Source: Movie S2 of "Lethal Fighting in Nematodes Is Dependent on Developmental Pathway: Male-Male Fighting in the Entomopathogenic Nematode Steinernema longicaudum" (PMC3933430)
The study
The authors place adults of the insect-parasitic nematode Steinernema longicaudum together in drops of insect blood (haemolymph), watch how they behave towards each other, and check their condition later. They test whether developmental history (passage or not through the infective juvenile stage) and social setting matter.

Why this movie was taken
It is one of four example recordings of two adult males kept together. The paper's standard set-up is a hanging drop of wax moth (Galleria mellonella) haemolymph, about 25 µl, containing the worms' symbiotic bacteria, viewed on a Nikon Optiphot compound microscope. Males were normally reared alone from infective juveniles; the rearing of this pair is not stated. Wild-type worms (strain CB2B in the paper's cultures), no fluorescent marker or stain described; a single view, with the round bright area being the microscope field. No clock or scale bar is visible in the first and last frames; frame interval and playback speed are not stated. The 2700 frames include many repeats.

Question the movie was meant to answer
How do two males sharing a drop behave towards each other, and how does each one's movement and posture compare over the recording?

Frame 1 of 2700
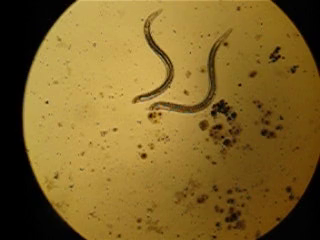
Two adult male *Steinernema longicaudum* share a drop of wax moth blood, the fluid in which this parasite normally feeds and mates inside a dead insect. Each male is a pressurised tube: dorsal and ventral muscles bend the body against internal pressure and an elastic cuticle, producing waves that drive crawling and swimming. The same muscles let a nematode male curl his tail around a partner, where sensory papillae and paired spicules serve mating. The symbiotic bacteria supplied as food are too small to resolve here, and the dark rounded clumps are probably insect blood cells and tissue fragments, some perhaps melanised.

With no female present, the pairing tests whether males ignore, court or attack each other, and whether contact impairs either one's movement.

At the start the males are separate, neither coiled around the other. Both hold smooth, open bends and look full-bodied, as expected of intact worms with working muscle and turgor. The clear, tapering ends are probably the heads, with the pharynx, and the blunter, slightly hooked ends the tails. If so, the tails lie only about a body width or two apart, close enough for easy contact. One frame cannot show whether either is moving or responding to the other.

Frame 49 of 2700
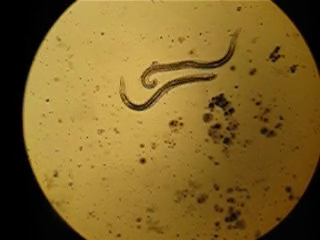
Both males are vigorously active, and they have made repeated contact that looks like tail probing followed by a brief attempt to grasp. One male's tail first comes up against the other's rear body. The two tails then cross, and this male bends into a deep loop that hooks around the other's tail while his head end meets the partner's body. Inside that hook the second male's tail winds into a tight spiral, so for a short time the tails lie one curl within the other. The hold does not last: the hook swings open, the spiral partly unwinds and they end side by side, heads pointing in opposite directions.

That strong tail curl supports the earlier head and tail assignment. It probably comes from contraction of ventral tail muscles; in *C. elegans*, contact sensed by sensory rays on the male tail makes him press the tail against a mate (PMC3618225), and the tail curls ventrally when he turns round her (PMC8374539). Here it could be misdirected courtship, the start of a fight, or chance entanglement. Both still bend freely afterwards, so neither shows obvious impairment.

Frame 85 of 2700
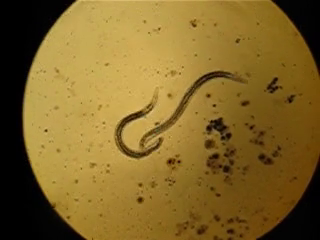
Both males keep re-engaging with each other, mainly with their tails, but neither yet holds on. One male's tail uncurls and comes up against the front part of the other's body, while the second male's tail touches the first's mid-body. That second tail then bends into a wide hook that encloses nothing. They part and both tails stay hooked, then the first male's tail opens near his partner's head. By the end their tails have met again, the first male's bent tail lying within the second's curl.

The roles are therefore mutual, with no clear attacker. The tail probably serves as both sensor and grasping organ, contact feeding back onto ventral muscles to tighten the curl. Curling without visible contact suggests the tail circuit stays aroused, or simply that curls form part of swimming. A lasting coil would better indicate mating-like grasping or combat; these brief contacts fit either. Both still bend deeply and reverse their curves, so neither looks weakened.

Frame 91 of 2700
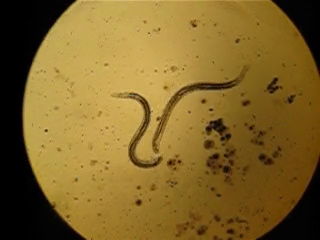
The males lose this hold too: the first male's tail straightens and slides out of the second male's curl, leaving the two tail tips almost touching. The second male's rear stays hooked while his front half swings away from his partner, turning his body from a C into an S. Opposite muscle sides must therefore be contracting at different points along his body, so the tail can probably stay flexed while a locomotor wave runs through the front. The first male's head end also bends the other way from before, so both males are still moving actively.

The release probably reflects the first male's tail muscles relaxing or reversing, helped by the pull of both bodies moving; the second male's curl had never closed around him. With their heads far apart and only their tails close, the encounter still looks like tail probing. It does not yet separate misdirected courtship from early fighting, and neither male looks impaired.

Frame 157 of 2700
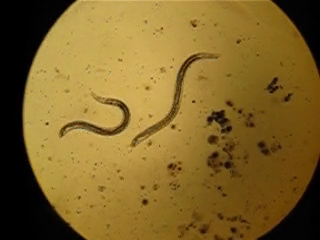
The males meet tail to tail once more, and this contact is followed by strong curling in both before they drift apart. After separating, they bring their tails back together until the tips hook briefly. They then part, and each tail winds into a tight curl around nothing, with the partner well out of reach. Both curls soon open.

That near-simultaneous curling fits a touch-triggered contraction of ventral tail muscle that outlasts contact, so the grasp closes too late to catch the partner. It strengthens the earlier idea of a persisting tail response, though one episode cannot exclude spontaneous curling.

Later the second male's head passes close to the first male's tail, which bends but does not wrap around him. The two end separated, with both bodies thrown into deep alternating bends. The hooking was mutual and too brief to count as a coil, so it still fits misdirected courtship or an opening to combat. Neither male is visibly weaker.

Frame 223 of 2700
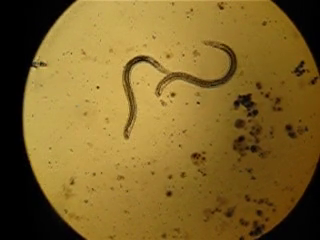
The two males stay within reach, but contact is now mainly head to tail and neither tries a sustained grasp. One male's clear, tapered head swings toward his partner's rear, withdraws, then meets it twice. At the final contact his head lies against the outer side of the partner's bent tail, so the curl faces away and cannot enclose him. Between these contacts, that tail lifts beside his front end without wrapping it.

Both bodies return to similar bends while barely moving relative to nearby debris, so the touches could simply arise as neighbouring waves bring the worms together. Alternating dorsal and ventral contraction would drive this, with little net thrust. Head-borne sense organs might also sample the partner, but no directed approach is clear.

Tail contact without a tight curl weakens the idea that touch alone reliably triggers grasping; where the tail is touched may matter. Fine material beside the inner edge of that tail could be spicules or debris. Neither male looks weakened.

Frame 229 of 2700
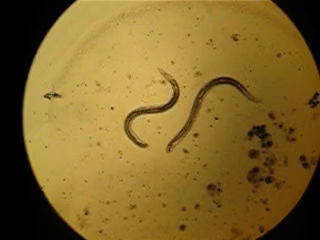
The two males break off the head-to-tail contact with no grasp at all, and both look as if they are simply swimming. The male whose head was touching his partner's rear lifts it clear and then bends it the opposite way. The partner's hooked tail straightens as it crosses into the hollow of the first male's C-shaped body, then swings past without curling.

In both worms the main front bend shifts toward the tail while an opposite bend forms behind the head. If no full cycle is hidden between views, this is a head-to-tail wave of alternating dorsal and ventral contraction, the pattern that drives forward movement in nematodes. Neither travels far relative to the debris, so thrust is probably poor here.

The earlier bent tail was therefore probably a phase of this wave rather than a failed grasp. The males end apart, tail tips about three body widths from each other, both still bending strongly.

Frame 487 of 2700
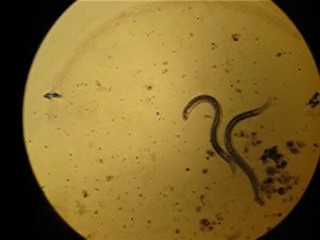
The males now travel and turn much more, and one male's tail begins to close towards his partner's head, though it never keeps hold. Early on the other male's tail winds into a tight empty spiral while only its outer side touches the partner. The males then change places, and the first male's tail bends round until his partner's clear head lies inside the loop; the loop reopens and the head comes out. The same tail spirals tightly beside the partner's front, and later, when the head enters his open hook again, the hook contracts into a small ring with the head left at its mouth. By the end his head crosses the partner's rear body while his own tail hooks around nothing.

Strong alternating muscle bends probably drive the travel, and nearby debris shifts as they stir the fluid. Entry of a head is twice followed by a tighter curl, as a touch-triggered ventral contraction would give, but the empty spirals show that touch is not the only possible trigger. Each time the grip closes too late or too far along the head.

Returning to contact despite this movement makes chance overlap of two stationary waves less likely, although confinement could keep them together. Both still bend strongly, with no visible impairment.

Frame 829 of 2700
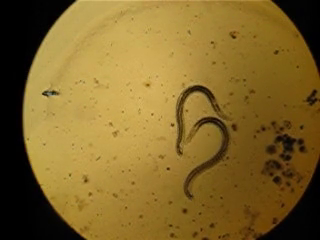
The males keep meeting and separating, and their tails curl strongly, but none of the contacts becomes a lasting grasp. After the head-to-rear contact ends, one male twice bends his whole body into a closed ring, first around a speck of debris and then with his tail against his own head. Both tails next wind into tight spirals side by side, touching only by their outer faces, and uncurl. Later a head lies inside the other's front bend. Near the end the partner's head comes to the mouth of one male's tail hook, which contracts into a tight spiral against the head without enclosing it, then opens as the head withdraws. They finish with one head beside the other's nearly straight tail.

The rings and paired spirals show that tail muscle can contract strongly without a partner in the curl, perhaps as lingering arousal or spontaneous activity. If the hollow side is ventral, as in mating nematodes, contact between the outer, dorsal faces would miss the grasping surface. The spiral closing beside the head suggests a grasp that just missed, whereas the final straight tail beside a head argues against grasping at every encounter.

The repeated returns remain compatible with mutual investigation or simple confinement. Both males still reverse deep bends, with no consistent weakening in either.

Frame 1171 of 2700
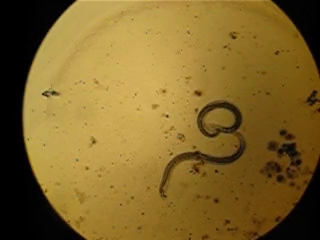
The males separate and then come back together, and one male now repeatedly wraps his tail around his partner's head without keeping hold. First he moves off until his head lies beside the clump of dark cells. His partner's head later reaches his tail, and the front ends slide alongside each other, heads facing opposite ways. From then on the partner's head keeps entering the bend of this male's body and tail. The tail clasps the head and opens, loops around it again, closes with the body into a ring that contains the head, and then winds into a spiral with the head at its mouth. Each wrap opens again after a few frames.

By the end the partner's head has withdrawn to the outer side, and the looped male's tail meets his own front end in a closed ring. Ventral tail contraction probably drives these closures, and their recurrence with the same partner's head inside makes them look like failed grasps rather than chance. They could also be swimming bends that happen to sweep over a worm held close by, since this male makes similar rings when empty.

The roles have become unequal, one tail wrapping and one head being wrapped. Both males bend strongly, so neither is visibly impaired.

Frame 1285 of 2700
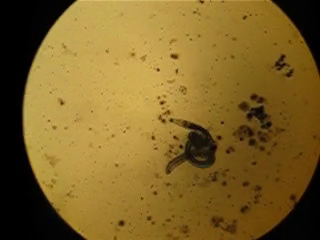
The males pass from brief wraps into their first sustained entanglement, and the male who had just formed the ring is the one whose tail closes on his partner. The ring opens first, so it was only a transient curl; his tail winds into an empty spiral and reopens. The partner's head then crosses his mid-body and enters his tail hook, which this time shuts around the head. Within about 20 frames of that entry both bodies are wound into a knot. The partner's rear also appears to loop across the gripper's front as the knot forms, which could be struggle or a counter-grasp. The knot's darkness comes from stacked, partly defocused bodies, not visible injury.

They stay knotted in each later view, with a clear tapered head projecting and a long rear section that swings out and bends freely. Because the partner's head went into the coil, the projecting head is most likely the gripper's and the free rear the partner's.

Contact on the hook's inner, probably ventral side may have let touch-driven tail contraction close the grip. Muscle force against internal pressure would then squeeze the partner's front end. Persistence makes chance crossing less likely and favours grasping, either misdirected mating or combat. The free rear's changing bends show the gripped male is still active, but harm cannot yet be judged.

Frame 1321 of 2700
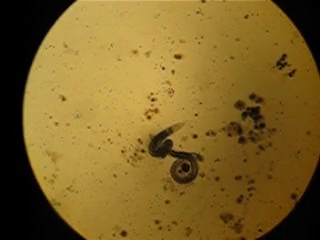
The entanglement holds through every view, while the gripped male's long free rear remains mobile and makes a grasp of its own on the wrong object. It swings out from the knot, extends into a deep S, bends into a hook and then winds tightly around a dark clump of insect material. The coil later widens into a ring still enclosing the clump, with the tip outside.

The clump lay near the tip before the curl closed, so touch may have triggered ventral tail contraction without recognising a male partner; a spontaneous curl that happened to trap debris is equally possible. Either way, curling alone is not evidence of courtship or attack.

The knot stays compact as the attached bodies change posture, implying sustained muscle contraction or mechanical interlocking by the holder's tail. His clear head continues to project and change angle. The free section's strong bends show no paralysis in the gripped male's rear, but his hidden front cannot be judged.

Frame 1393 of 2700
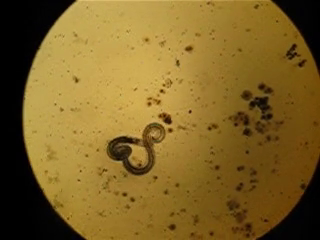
The males stay locked together throughout, so muscle contraction or mechanical interlocking is outlasting large changes in posture. The gripped male's long free rear releases the debris clump, straightens, sweeps into an arc and then winds into a ring around little or nothing. It extends fully again, loops back until its end crosses the holder's clear-headed front beside the knot, and finishes in a tight end-coil that is also empty. This repeated curling without a clump weakens the idea that debris touch triggered the previous coil; cycling waves of strong bending, or grasping that keeps missing, fit better. The loop back over the holder could be an attempt to grasp him in return or only part of the cycle.

The clear head meanwhile swings through widely different directions and finally reaches the base of the free section's end-coil. The pair also moves clear of nearby dark debris.

Neither the holder's head nor the gripped male's rear is paralysed. The knot is best read as the holder's tail wound round his partner's front half, whose head stays hidden. It flattens into more distinct turns at the end, but it does not release, and injury inside it still cannot be judged.

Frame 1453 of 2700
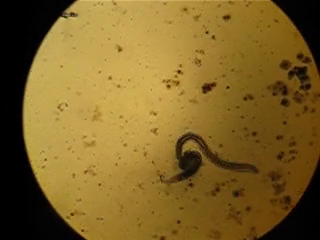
The grip survives another round of vigorous movement, so the males are firmly locked by sustained muscle contraction, interlocked bodies or both. The knot opens slightly, exposing more of the holder's clear-headed front, then compacts again without release.

The gripped male's long free rear cycles strongly. Its end-coil opens into a ring, straightens, loops back until its end reaches the knot beside the clear head, stretches into an S, recoils around nothing and extends again. Most of these coils again hold no object, which favours repeated bending over touch-triggered grasping. The movement could be struggling to escape, or swimming strokes by a worm anchored at one end. The loop back to the knot might be a grasp at the partner or just part of the cycle.

The clear head changes direction too, though rotation of the knot could carry it passively. The free section shows no fading of strength; the compressed region remains hidden, so harm there is still unresolved.

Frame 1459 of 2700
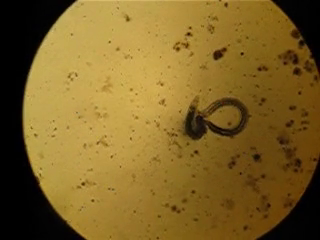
The grip holds while the gripped male's long free rear sweeps from an S into a wide arc and then closes a loop, bringing its end back to the knot beside the base of the clear head. It has made such returns before, so it could be an attempt to grasp the holder or push free, but a worm anchored at one end would also pass through this posture while stroking. Midway the free tip comes close to a small dark clump without coiling around it, further evidence against debris contact as a reliable trigger.

The clear head and the base of the free section swing around the same way, so the knot probably turned largely as one unit, driven by the free section's strokes. Head movement here is therefore weak evidence of activity in that male. The pair gains little ground relative to debris.

The knot also loosens into a clearer hook formed by the clear-headed body around the free section's base, as expected if his tail is the gripping one.

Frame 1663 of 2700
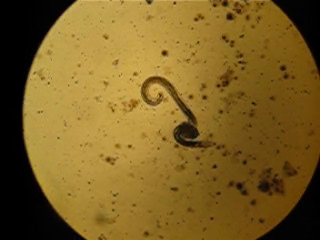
The lock holds, and within it the gripped male's movement collapses. At first his long free rear still cycles vigorously: the knot opens into a wider, angular arrangement with the rear extended straight, then compacts, and the rear coils, loops back over the holder's front, stretches into S-bends and drags the pair through nearby debris. Then it slows sharply. It coils, folds back and presses its hooked end against the knot, and stays there almost still for about 25 frames before reopening into an empty tail hook that changes shape only slowly. Frame-to-frame change in the pair, after allowing for drift, falls more than tenfold between the earlier cycling and the end.

The slowing begins while his head end is still inside the coil, which fits building nerve or muscle damage from the squeeze. Fatigue or a resting pause could look the same. The hooked end resting on the knot may have been a late counter-grasp, although it failed to loosen anything.

The clear-headed holder and the knot keep almost the same shape and place through these last movements. His front runs smoothly into the outer turn of a compact ball, as expected if his hidden tail sustains the coil. His stillness could reflect steady gripping or reduced activity. No release is visible, and harm inside the knot cannot be judged, but a grip this lasting is no longer brief probing.

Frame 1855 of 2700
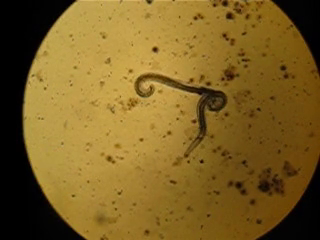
Only the clear-headed holder now moves to any extent, while his partner's long free rear keeps the nearly fixed tail hook it had already settled into. With the knot and the rear almost still, the clear head bends round the knot, straightens away and repeats this before the pair shifts. Rotation of the knot cannot explain that, so this male's front muscles are actively bending him; whatever carried his head earlier, these swings are his own. The wrapping could be probing, tightening the coil or straining to get free.

By the end the pair has swung round and the dark ball has opened into a smaller, clearer coil, exposing much more of the clear-headed front in a shallow S with a sharper bend behind the clear tip. Slippage or partial muscle relaxation probably loosened the grip, but the males stay joined. The lighter coil supports stacked bodies as the source of the darkness. The steady tail hook could be sustained ventral contraction or waning activity; its persistence without a stroke extends the loss of movement that began during the squeeze.

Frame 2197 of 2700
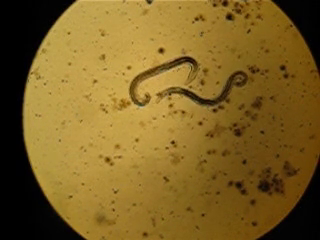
The grip finally ends, and the holder pulls his tail off his partner's front end, exposing the partner's own clear head. He first folds forward toward the partner's tail, then swings his front away while his tail still rings the partner's head region. The coil slides to the head and slips free still tightly curled, and it stays closed around nothing for some time afterwards, so his tail muscles had not simply relaxed. The hold had lasted about 750 frames, more than a quarter of the recording. Afterwards he bends into a loop, brings his head back across his partner's head, stretches into an S beneath it and winds his tail around nothing. His movements are slower than before the fight but cover the whole body.

The freed male barely changes posture. His tail stays hooked and his front stays sharply bent near the gripped region, with only a slow change in body curvature and slight opening of the hook, even when his partner touches or nearly touches him. Nematodes carry their main nerve ring around the pharynx, so squeezing there probably disrupted motor control or local muscle; fatigue or temporary quiescence is also possible. He remains full-bodied without visible rupture, but this clear asymmetry favours harmful combat over harmless misdirected courtship.

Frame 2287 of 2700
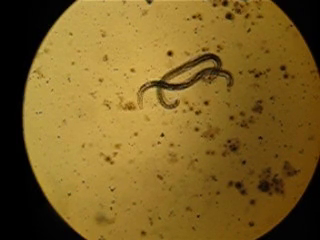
The former holder returns to his partner and slides across him, while the released male seems mostly to be pushed about. The holder's tail spiral opens as his clear head swings one way, then the other. His head next meets the partner's head, passes into the partner's front bend and crosses the rear body. By the end he lies over the partner at two places, with his tail only loosely hooked and holding nothing. Strong alternating bends show that his muscles and motor circuit still work well.

The partner keeps nearly the same cane-like posture, with head bent and tail hooked. His body tilts and shifts as the holder moves against him, and nearby debris shifts too, so contact and stirred fluid probably account for most of his displacement. His hook opens slightly, so a little muscle activity or elastic relaxation is possible.

His lack of an obvious response even to head contact strengthens the case for impairment after the squeeze, though quiescence could look similar. The holder's return could be renewed attack, misdirected courtship or chance swimming; no new coil has formed.

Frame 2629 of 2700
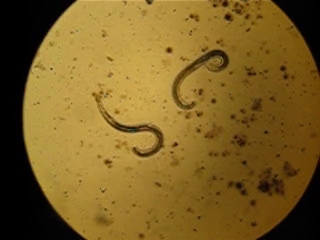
The contest has become one-sided: the former holder keeps probing, coiling and turning, while the released male stays in place with only slow changes in posture. The holder's tail winds into a tight spiral against his partner's bent front, where it stays for some 30 frames without taking hold. He then slides back until his tail lies over and within the partner's tail hook, and draws it out. He reverses end for end so that his clear head touches the outer side of that hook, while his body and then his tail coil around a small clump of debris and keep it for roughly 100 frames. He lets go and swings round, and his tail passes close to the partner again before curling around nothing. No new grip forms, so the return did not become a sustained second attack.

Holding debris so long shows again that his curl is poorly selective for what it closes on.

The partner does not withdraw or swim. His front bend tightens into a near-ring around his clear head. His tail hook curls tighter as the holder's tail is drawn through it, then gradually opens and keeps opening after the holder has moved clear. This suggests weak residual muscle activity, though elastic recoil, contact or stirred fluid could contribute, so full paralysis or death cannot be claimed. The squeezed front remaining most contorted fits local nerve or muscle damage, but quiescence remains possible.

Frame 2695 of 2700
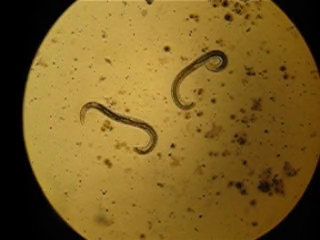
The contest ends with the two males apart and in very different states: the former holder swims with deep bends while the released male stays almost frozen. The holder's head first lies among a small debris clump, then bends to one side, the other and back. One bend that starts behind his head next appears at mid-body, as expected of a head-to-tail wave of alternating dorsal and ventral contraction. A full stroke takes about 40 to 45 frames, compared with about 25 to 30 early in the encounter, so he is vigorous but slower. His tail hook tightens, nearly straightens and re-forms with no partner in reach, so these curls look like part of swimming rather than grasping. He gains little ground and does not return to his partner.

The released male keeps his ringed front and open tail hook, with at most a slight tightening around his head; the hook's earlier opening has stalled. No swimming wave appears. Having bent as vigorously as his partner before the squeeze, he was probably disabled by it, through nerve or muscle damage near the pharynx. He looks intact, so paralysis, death and quiescence cannot be separated here, nor can intent, although the outcome favours harmful combat.

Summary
Each male bends a pressurised body with alternating dorsal and ventral muscle contractions; the same muscles curl the tail into a grasping organ. From frame 1 to about 1200, both males swam vigorously and repeatedly touched by tail or head. Tail hooks formed, and some tightened beside or around the partner's head, but all slipped or closed on nothing. Between about frames 1086 and 1151 one male wrapped the other's head several times. At about frame 1211 the same male's tail shut around that head, and by 1231 they were knotted. The held male's free rear looped, stretched and coiled strongly until about frame 1580, then slowed sharply: frame-to-frame change in the pair fell more than tenfold by frames 1650–1700, and the rear settled into a nearly fixed hook while the holder's head still bent.

The holder pulled his still-curled tail off his partner's head at about frame 1976, after some 750 frames. He then swam, probed and curled again; the released male changed posture only slowly, even when touched (frames 2000–2695). Compression probably disrupted nerves or muscles near the pharynx. Frame interval is unknown, so durations in minutes cannot be given.

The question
The movie answers partly. It clearly shows mutual, repeated contact, then one male coiling his tail around the other's front end in a prolonged grip (about 1211–1976). Movement and posture were similar at first (frames 1, 223) but strongly unequal afterwards: the former holder makes deep swimming bends, though about 40–45 frames per stroke instead of 25–30, while the released male keeps a bent, finally ringed front and a hooked tail.

This favours harmful combat over harmless misdirected courtship, and the authors' captions call their other male pairs fights or counterattacks. Intent is not visible here, and paralysis, death and quiescence cannot be separated. One pair without a lone or unfought control cannot address developmental history or social setting.

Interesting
1. The held male weakened during the grip, from about frame 1580, before release. Damage may build up with squeezing time and depend on where the squeeze falls. In Movie S4, where the authors describe a wrap around the front end, the victim also ends nearly still with a hooked tail; in Movie S1, a tail wrap, they describe loss of movement in the rear first. Moderate confidence; fatigue is an alternative. Separate pairs after graded grip times and positions, score touch responses and recovery, and examine the gripped region for crushed tissue or spicule wounds.

2. Tails coil around debris in both males (the held male at frame 1321, the former holder at about 2436–2546) and often around nothing. Combat may reuse a mating grasp that is poorly selective for its target. Moderate confidence that the trigger is unselective; low that the circuit is shared. Compare curling in solitary males and in males given females, males or beads, then ablate the tail papillae.

3. Head contact on a hook's outer side led to no grasp (frame 223), whereas entry inside a curl was often followed by tightening (about frames 346, 391 and 1086–1151) and finally by the lock (1211). Inner contact may be needed but is not sufficient; how far the head has entered when the curl shuts may decide. Low confidence. Score contact side, depth and outcome across many fast, timed recordings.

